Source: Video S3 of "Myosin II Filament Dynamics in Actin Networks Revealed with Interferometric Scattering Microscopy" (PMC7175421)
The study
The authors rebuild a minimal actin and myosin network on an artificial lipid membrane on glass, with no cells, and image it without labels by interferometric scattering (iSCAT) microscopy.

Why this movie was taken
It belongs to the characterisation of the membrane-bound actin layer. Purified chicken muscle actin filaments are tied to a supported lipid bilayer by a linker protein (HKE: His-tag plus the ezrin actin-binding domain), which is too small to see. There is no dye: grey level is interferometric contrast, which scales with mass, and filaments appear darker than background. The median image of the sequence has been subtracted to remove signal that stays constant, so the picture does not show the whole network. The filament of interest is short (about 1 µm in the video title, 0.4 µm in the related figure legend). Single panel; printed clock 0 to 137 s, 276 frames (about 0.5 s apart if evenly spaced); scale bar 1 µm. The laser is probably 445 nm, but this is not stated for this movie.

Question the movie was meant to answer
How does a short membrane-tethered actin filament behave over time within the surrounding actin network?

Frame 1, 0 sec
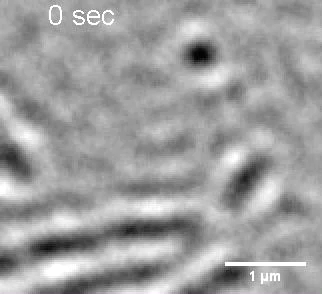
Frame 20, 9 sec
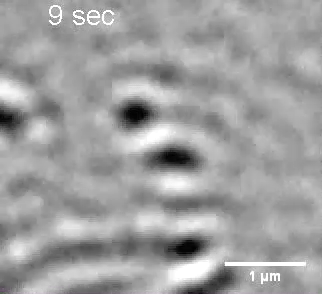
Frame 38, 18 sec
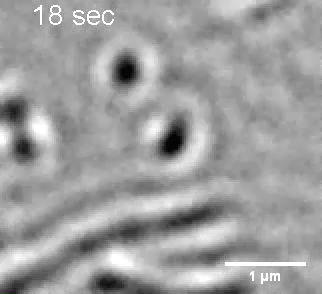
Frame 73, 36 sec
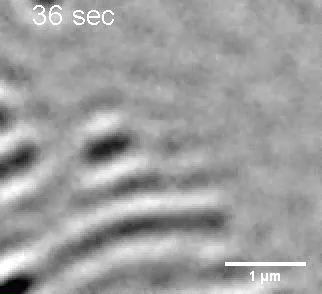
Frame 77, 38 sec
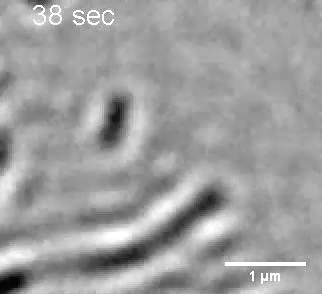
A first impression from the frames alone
Rotation and sideways motion imply drag spread along the whole rod, as if it is held at many points. From the notes: rotational diffusion is about 0.3 rad²/s, diffusion across the axis 0.0055 µm²/s and along it 0.012 µm²/s. Established mechanics: for a rod with uniformly spread sideways drag, rotational over sideways diffusion equals 12 divided by length squared. Inference: this gives about 0.47 µm, matching the rod's measured 0.45-0.55 µm without fitting a length. A single anchor is therefore unlikely to dominate drag, although two anchors about 0.27 µm apart would give the same ratio. If linkers diffused at 1 µm²/s and their drags simply added, about 180 would be needed, close to one per actin subunit over 0.45 µm. Slower linkers or extra surface or fluid drag therefore seem more likely.

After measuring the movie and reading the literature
Short actin rod's drag is spread lengthwise
One half-micrometre actin filament on a membrane turns about its middle and drifts sideways as if friction is spread along it, and three other filaments roughly agree, but this cannot count its linkers, and the friction is about ten times the paper's own linker estimate.

How does a membrane-bound actin filament feel friction: at one or two tethers, or along its length? For uniform sideways drag, rotational over sideways diffusion equals 12 over length squared.

The needed tests come first. Varying linker density and measuring linker diffusion are impossible with these movies. Length scaling could be tried on only four filaments, and is mixed. All four give an exponent of -2.02 [-2.20, -1.83], but the three short ones alone give -1.01 [-1.81, -0.08]. The agreement therefore leans on one 3.3 µm filament in Video S4, which bends and is confined. Effective over visible length is within error of one in 2 of 4; the main rod is low (0.81 [0.69-0.95] for its fitted length) and the shortest is high, partly through missed half-turns.

The first reader's numbers are confirmed. I followed the rod through 276 of 276 frames. In free windows it diffuses at 0.0107 µm²/s along, 0.0050 across and 0.29 rad²/s in rotation, for an effective length of 0.45 µm [0.39-0.52], or 0.43 after correction. The rod measures 0.47 µm by half-maximum and about 0.56 by fitting; the legend says 0.4. So the match is good to about 25%. It holds in 3 of 3 free windows and fails in the other two, one beside the long filament, where rotation drops sevenfold.

The rod turns about its middle, within 0.02 µm, when free. That excludes a lone off-centre anchor, and two or three random fixed anchors fit in only 3-10% of simulations. But the ratio cannot count tethers: a rod in plain water would come within 20%. The surface is implicated by size alone, drag being some 600 times that in water.

Two facts count against simply adding linkers. Independent point linkers resist equally in all directions, yet lengthwise motion is clearly easier in 2 of 4 filaments, less securely in a third. And the paper's assumed density and linker diffusion predict motion 6-18 times faster than measured in this rod. Slower linkers, more of them, steric guidance or collective bilayer drag could explain this; the cause is untested.

The paper tracked orientation and plots the two body-frame MSDs but, in what I read, not rotation, the drag centre or the mismatch. Slow membrane-bound linkers and supported-bilayer drag theory are known. This is standard mechanics in a new case; the mismatch is the more useful part.

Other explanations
1. One dominant anchor: off-centre is excluded in free windows (pivot within 0.02 µm); at the centre, D_r would be near the water value, some hundreds of times higher. Likelihood <0.03.

2. Two or three fixed anchors, symmetric, about 0.26 µm apart: fits this rod's ratio, 3-10% by chance. About 0.1. A few fast-exchanging anchors that average to uniform are not excluded. The off-centre pivots beside the filament would suit a temporary extra contact.

3. Continuous membrane or near-surface drag: same ratio; explains D_par/D_perp above 1 and the excess drag more easily. About 0.4 as main source. Water near a wall alone is too weak by about two orders of magnitude (inference).

4. Steric guidance by the network: seen in frames 141-187 (D_r down sevenfold); may add to D_par/D_perp elsewhere. The free-window intervals are 1.26-5.5, 0.88-4.3 and 1.3-2.5, so one of three includes 1.

5. Artefact: localisation noise negligible, blur barely changes L_eff. My 0.5 s start-orientation values (0.0103, 0.0053 µm²) agree with Fig 1F. Aliasing is small here (11 of 275 turns over 1.2 rad) but serious for the 0.36 µm rod (0.88 rad rms).

6. Coincidence through loosely known length: open for the single rod and for the three short ones taken alone.

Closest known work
Nearest opened paper: PMC7175421, the source: same filament, body-frame MSDs, additive linker drag assumed. Left as new: rotation, drag centre, and the mismatch with the assumed drag.

PMC6023006 (opened in passages): review of membrane drag with the Evans-Sackmann supported-bilayer model; says its rotational expression has not been tested. Cites Camley and Brown 2013 (shape anisotropy in supported bilayers) and Ziemba and Falke 2013 (additive drag of bound lipids), which I did not open; leads only.

PMC4860596 (opened in passages): optical-trap drag of single membrane-bound Myo1c holding actin; diffusion about tenfold below its lipid in supported bilayers, so slow linkers are plausible. No free filament diffusion in the passages read.

PMC6354740 (opened in passages): rotation and body-frame translation of E. coli and synthetic rods on a bilayer, with binding-induced rocking. Same kind of measurement, other objects, different result.

PMC6610617 (opened in passages): microtubules on membrane-bound kinesin, linker accumulation modelled; no rotation found.

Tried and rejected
Greedy blob tracking lost the rod; replaced by global path linking. Free shape fits hit bounds, so length is a range. Long-filament fits slipped in about frames 79-100 and after 146; only 1-78 and 101-145 used. Its L_eff is 2.6-3.65 µm depending on lag and estimator, its robust D_perp (0.0005) is below the mean-square one (0.0008), and its pivot is undetermined. The 0.74 µm rod has 30 steps and D_perp 0.0050, no lower than the shorter main rod. My first draft said sideways diffusion fell in proportion to length; for the short filaments alone that is not shown. Not testable here: other linker densities, linker diffusion in the same bilayer, many lengths. Ten searches (open titles and abstracts) found no paper making this test for actin on a bilayer.

